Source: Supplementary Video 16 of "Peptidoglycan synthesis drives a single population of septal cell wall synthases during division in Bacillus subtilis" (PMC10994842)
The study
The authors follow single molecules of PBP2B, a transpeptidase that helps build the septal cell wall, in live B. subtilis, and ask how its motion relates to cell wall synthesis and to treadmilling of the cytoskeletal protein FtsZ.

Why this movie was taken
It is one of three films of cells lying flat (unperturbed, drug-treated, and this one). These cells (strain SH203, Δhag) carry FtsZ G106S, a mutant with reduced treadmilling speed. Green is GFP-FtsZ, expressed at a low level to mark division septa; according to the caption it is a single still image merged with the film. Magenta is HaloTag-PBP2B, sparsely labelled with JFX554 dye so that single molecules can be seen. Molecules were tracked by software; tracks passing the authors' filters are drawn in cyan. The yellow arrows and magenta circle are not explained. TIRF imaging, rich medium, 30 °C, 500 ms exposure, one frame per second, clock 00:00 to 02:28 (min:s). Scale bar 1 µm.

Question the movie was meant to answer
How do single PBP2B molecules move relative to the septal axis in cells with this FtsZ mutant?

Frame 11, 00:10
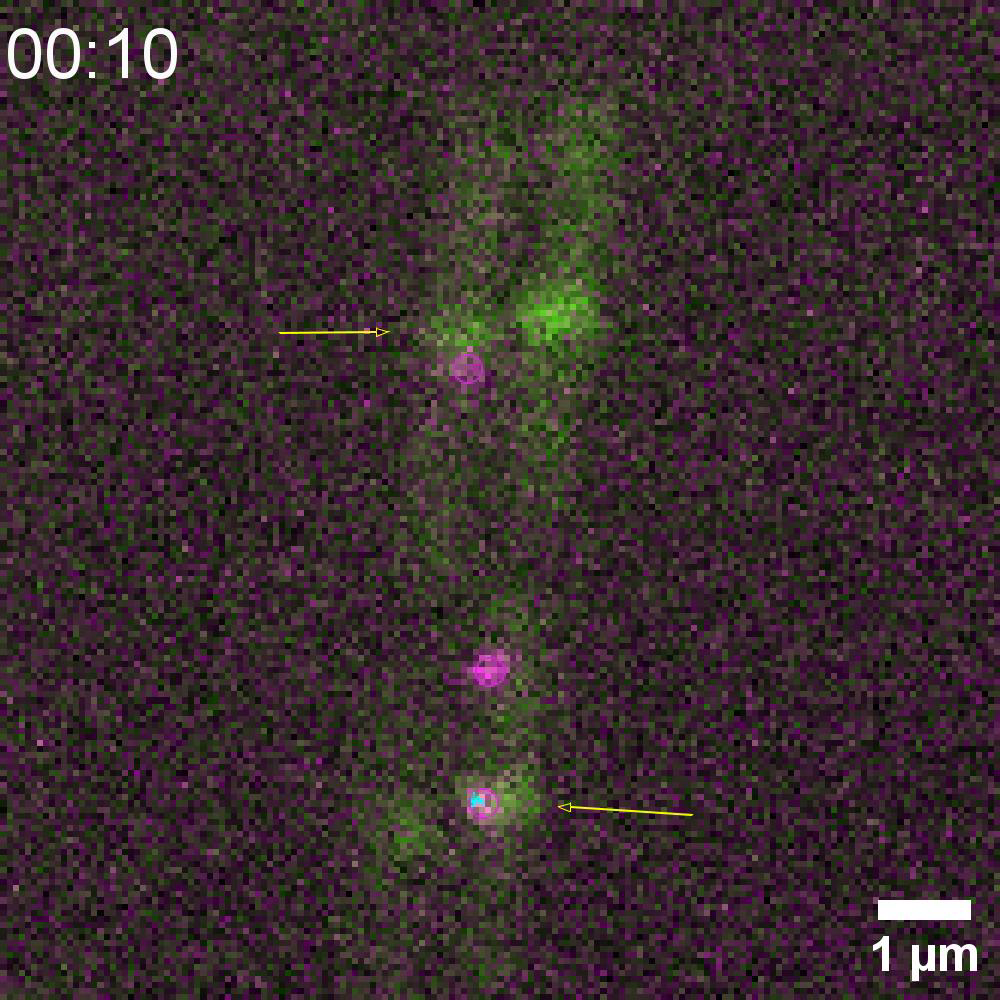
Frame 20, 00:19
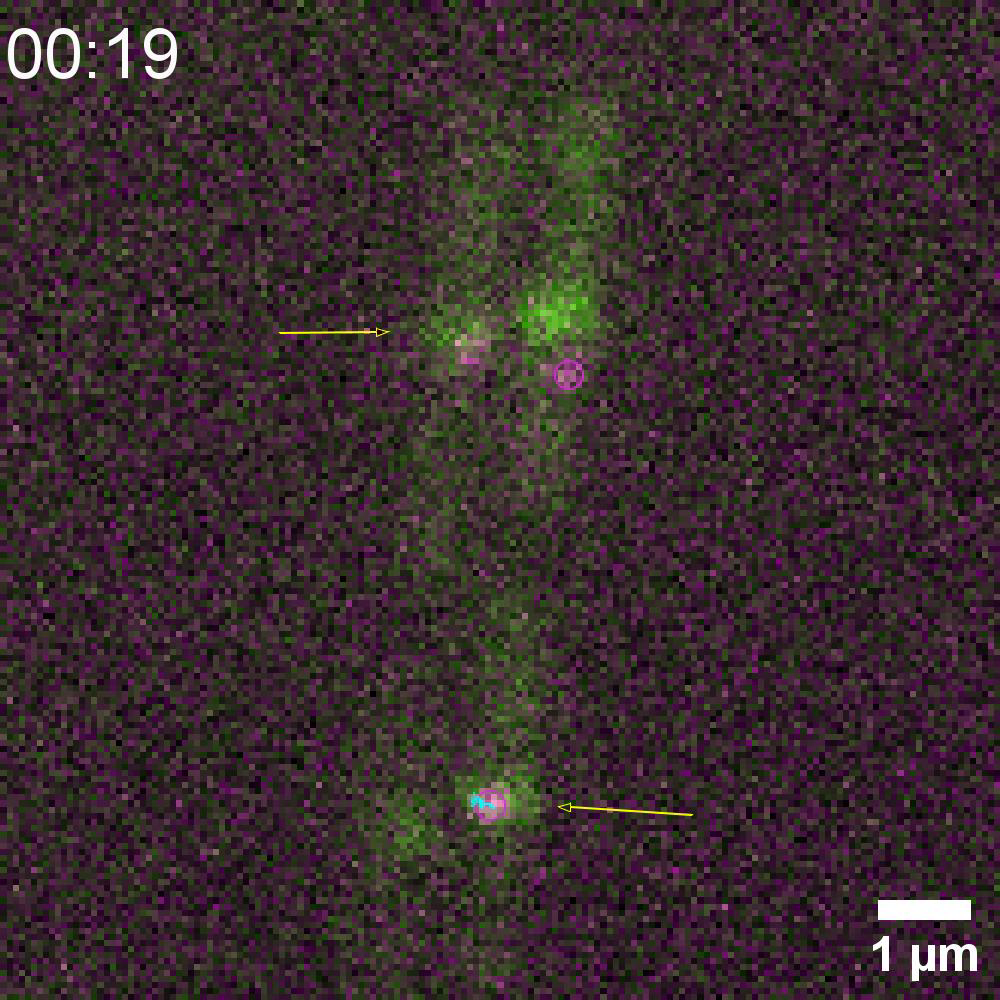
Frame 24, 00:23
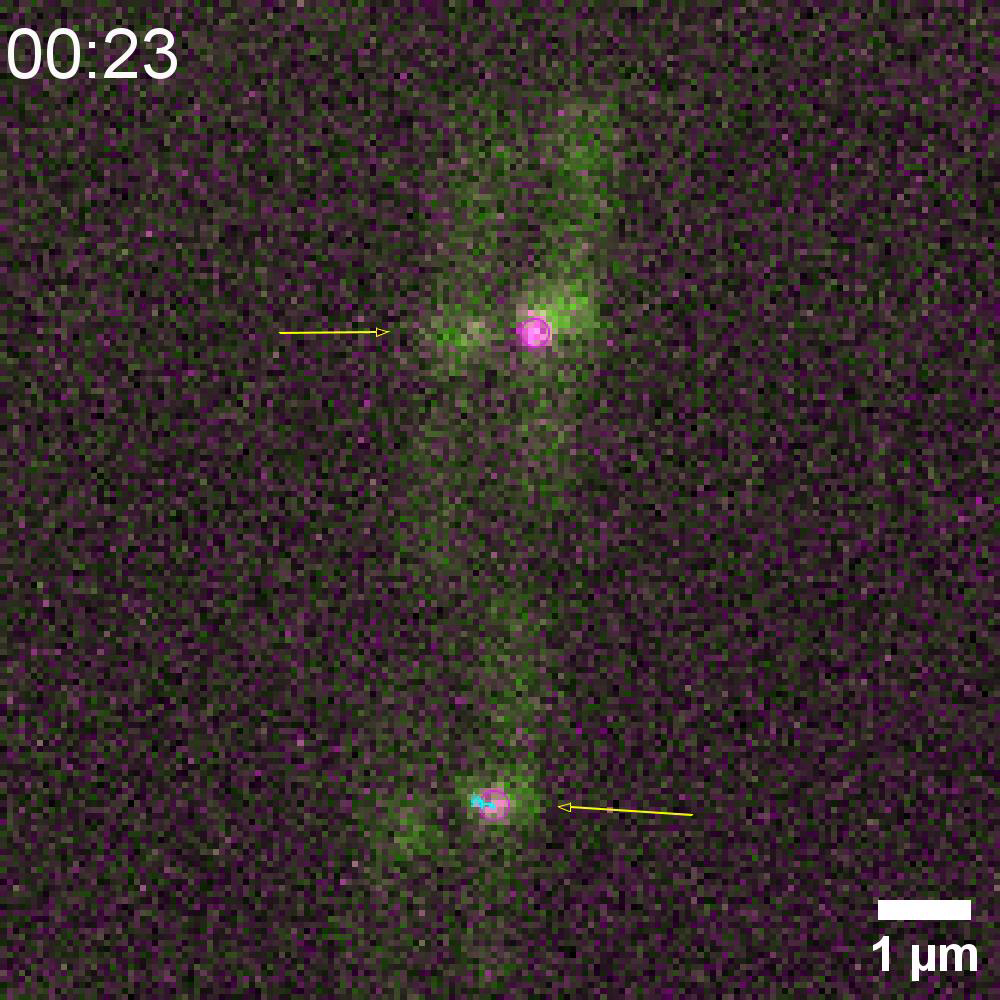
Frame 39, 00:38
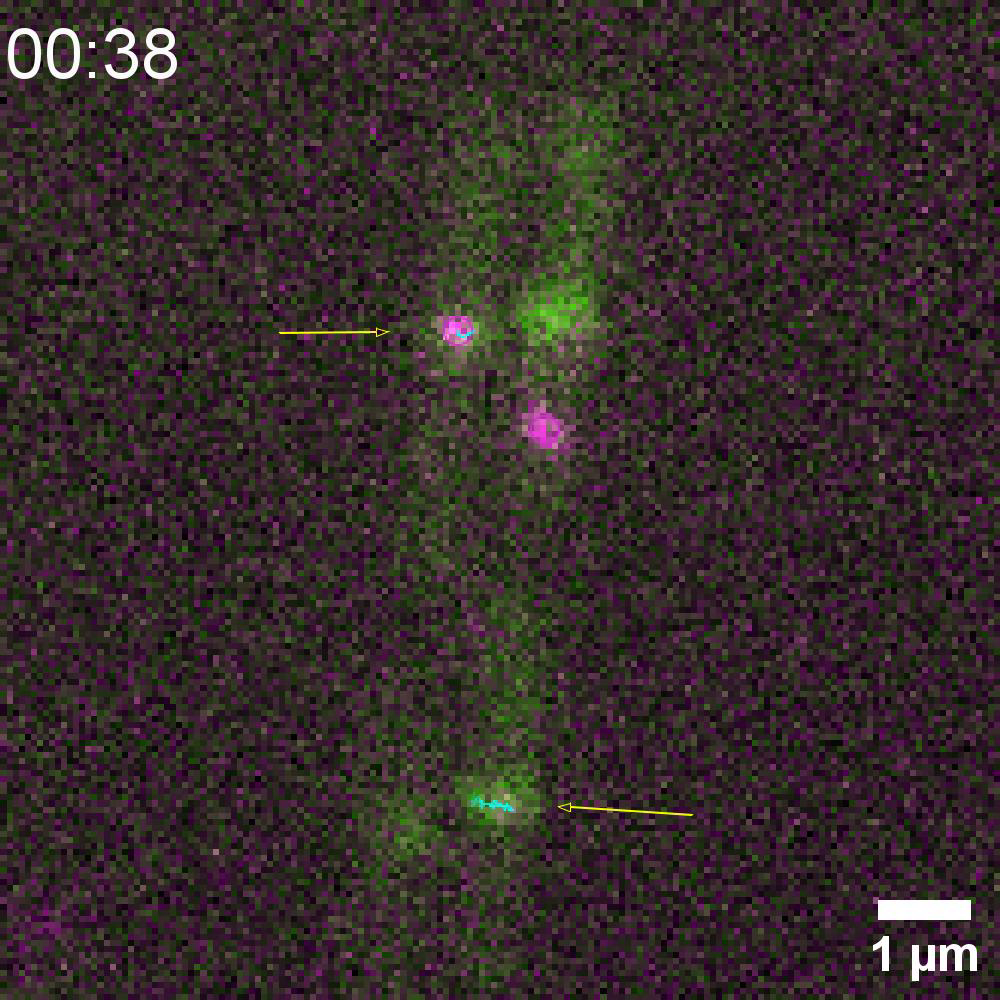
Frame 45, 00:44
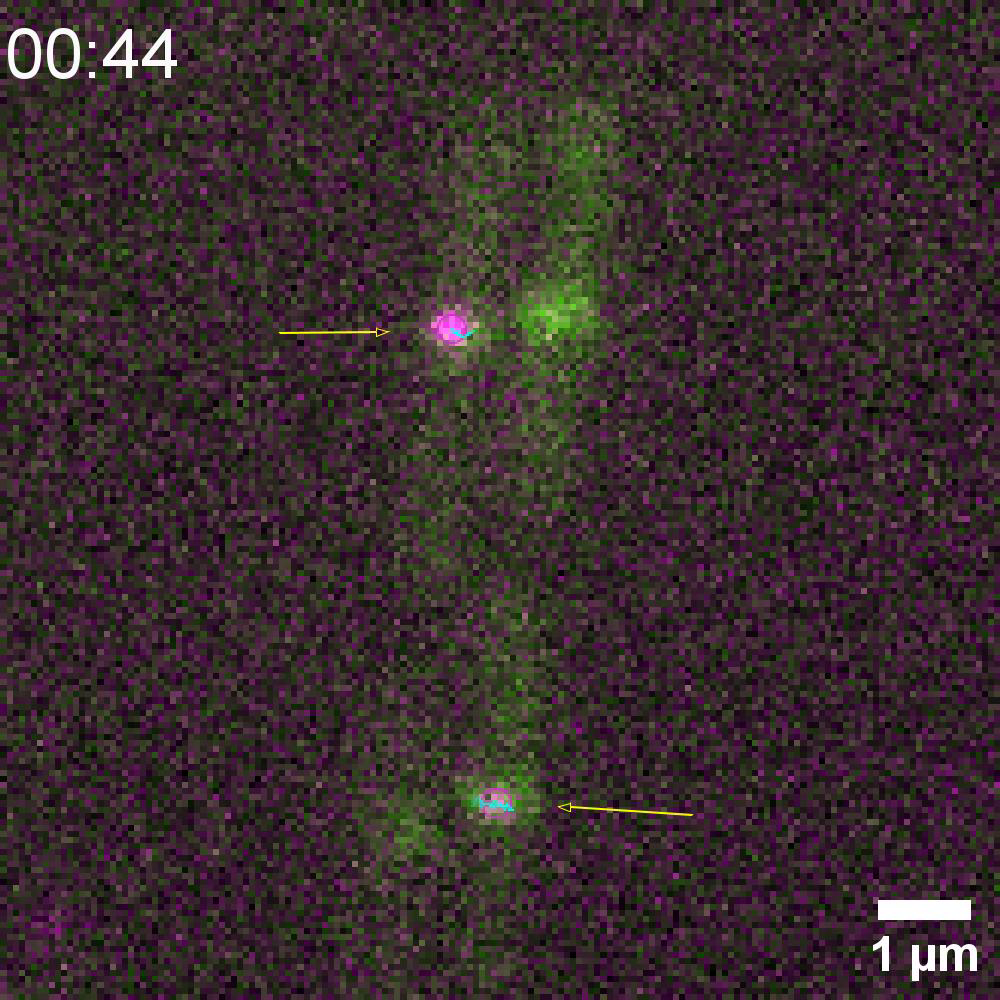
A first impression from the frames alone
PBP2B waits beside the ring, moves onto it, then starts a slow directed run. Seen: from about 00:10-00:12 PBP2B wavers about 0.25 µm along the cell from the middle of the FtsZ band without progress. Around 00:18-00:20 the signal shifts onto the band. From about 00:26 it creeps across the cell and gains an accepted track, then brightens by 00:38. Inference: this could be a stepwise capture, with loose docking next to the ring, transfer onto it, and activation into processive motion. The accepted tracks leave out the docking stage, so a filter for directed motion would miss it. Continuity rests on faint signal, so separate molecules are possible.

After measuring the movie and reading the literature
Wall-building enzyme lingers beside division ring, then joins
In one bacterial cell a fluorescent wall-building enzyme hovered about a quarter of a micrometre from the division ring, the signal then shifted onto the ring with one apparent step back, stayed nearly still and crept slowly across the cell, but the film cannot prove that it was one molecule throughout or that the wait is a real step.

The tests that would settle this claim, many runs aligned to their start and FtsW imaged likewise, cannot be done with these films. Of four run starts that can be seen in three films, an off-axis wait precedes arrival in two, and only here does a directed run follow directly.

PBP2B must find the division site before it builds septal wall. In this FtsZ G106S cell a spot sat 0.24-0.29 µm along the cell from the FtsZ centroid in frames 13-19, far above empty frames, and almost as still as a spot on the band. It then shifted onto the band. Drift is excluded by the lower septum. Some details need correcting: off-axis signal existed from the first frames; frame 12 is blank; at frame 22 the signal was off-axis again and at 23 faint; directed motion is clear only from about frame 31. The run, about 9 nm/s, is ordinary for slowed FtsZ. The brightening follows position across the cell, as TIRF over a round surface predicts.

Whether it is one molecule is likely but unproven. A one-spot fit is preferred in 17 of 18 frames around the shift, with frame 20 leaning to two. Brightness matches at equal positions, but any single dye would match. The faint frame lies inside the interval the reader named as refuting.

In Video 15 a spot was similarly still at 0.19-0.27 µm for five frames and then on the band at the next; I had missed this at first. Blank frames precede it, and a second molecule appears at that septum before the accepted track. Video 14 and the other Video 15 run show no such wait. In a neighbouring cell here a molecule visits a band and leaves. Across the films slow stretches occur in 6 of 8 near-band tracks and 4 of 36 far tracks, but the way near tracks were selected favours slow ones, so this is only a lead.

The source paper already proposes that diffusive complexes are recruited to the ring and then sit or run, and plots diffusive-to-processive transitions. Its flat-cell analysis keeps only gap-free directed tracks, so it could not include the arrival; the reader is right there. In S. pneumoniae PBP2x also diffuses, attaches to rings and moves.

What is left as new is a side view of a known kind of event, with an unexplained seven-second stillness on the skirt of the FtsZ band. Its cause, whether slow diffusion, fringe FtsZ or a real pre-capture state, is untested.

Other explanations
(1) Two or more molecules: one leaves or bleaches near frames 20-23 and another appears on the band. About 25%. For: gaps at 12 and 23, return at 22, frame 20 leaning to two spots; in Video 15 a second molecule at one septum is decisive in frames 47-53 (BIC gain 63-358); in the neighbouring cell a molecule visits a band in frames 22-25 and leaves. Against: 17 of 18 frames prefer one spot; matched brightness (which any single dye would share).
(2) A distinct, ordered docking state before the ring. About 10-12%. For: mobility as low as on-band; slow stretches in 6 of 8 near-band tracks against 4 of 36 far tracks in three films. That comparison is biased: five frames inside a 0.3 µm strip already favours slow spots, several 'near' tracks may be on mis-located bands, and bins were chosen after the event. Against: absent in 2 of 4 starts; slow stretches also occur far from bands (4 of 36 tracks); return at frame 22.
(3) Drift, chromatic or display artefact. Under 5%: the shift is within magenta and the lower septum did not move.
(4) Brightening from activation or a second copy: unlikely; it follows position across the cell.

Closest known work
Nearest: PMC10994842 (source, opened): same protein, recruitment model and plotted diffusive-to-processive transitions. Left as new: a long-axis view of one arrival with a still, off-axis stretch before it. PMC6386697 (S. pneumoniae, passages read): PBP2x diffuses around cells, other molecules attach to septal rings and move; diffusive ones not analysed; no off-ring wait there. PMC9525312 (E. coli FtsN, passages read): stationary/processive transitions; cites in vitro diffusion-and-capture of the FtsN tail; fast diffusers filtered out. PMC10994846 (S. aureus, passages read): processive motion and direction changes only. PMC7066135 (Pal capture, abstract only): another protein. Searches gave no aligned-run analysis of off-axis dwelling.

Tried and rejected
Not run, and needed: many runs aligned to their start; FtsW in the same way; raw data for frames 12 and 23. Near-against-far slow stretches: run, suggestive (6 of 8 against 4 of 36 tracks) but biased, so not used as support. My first report said 0 of 2 other movies had a still wait and that arrival seems common; fitting Video 15 properly corrected the first to 1 of 2, and the count (2 of 4) does not support the second. A check positions were clipped by fit bounds and are replaced by a check. An earlier near/far comparison failed because FtsZ peaks were mis-found. Drift rejected. Separate FtsZ focus under the waiting spot: none seen; broad band on both sides. Ring detection missed bright spots; two view calls were cropped off target.

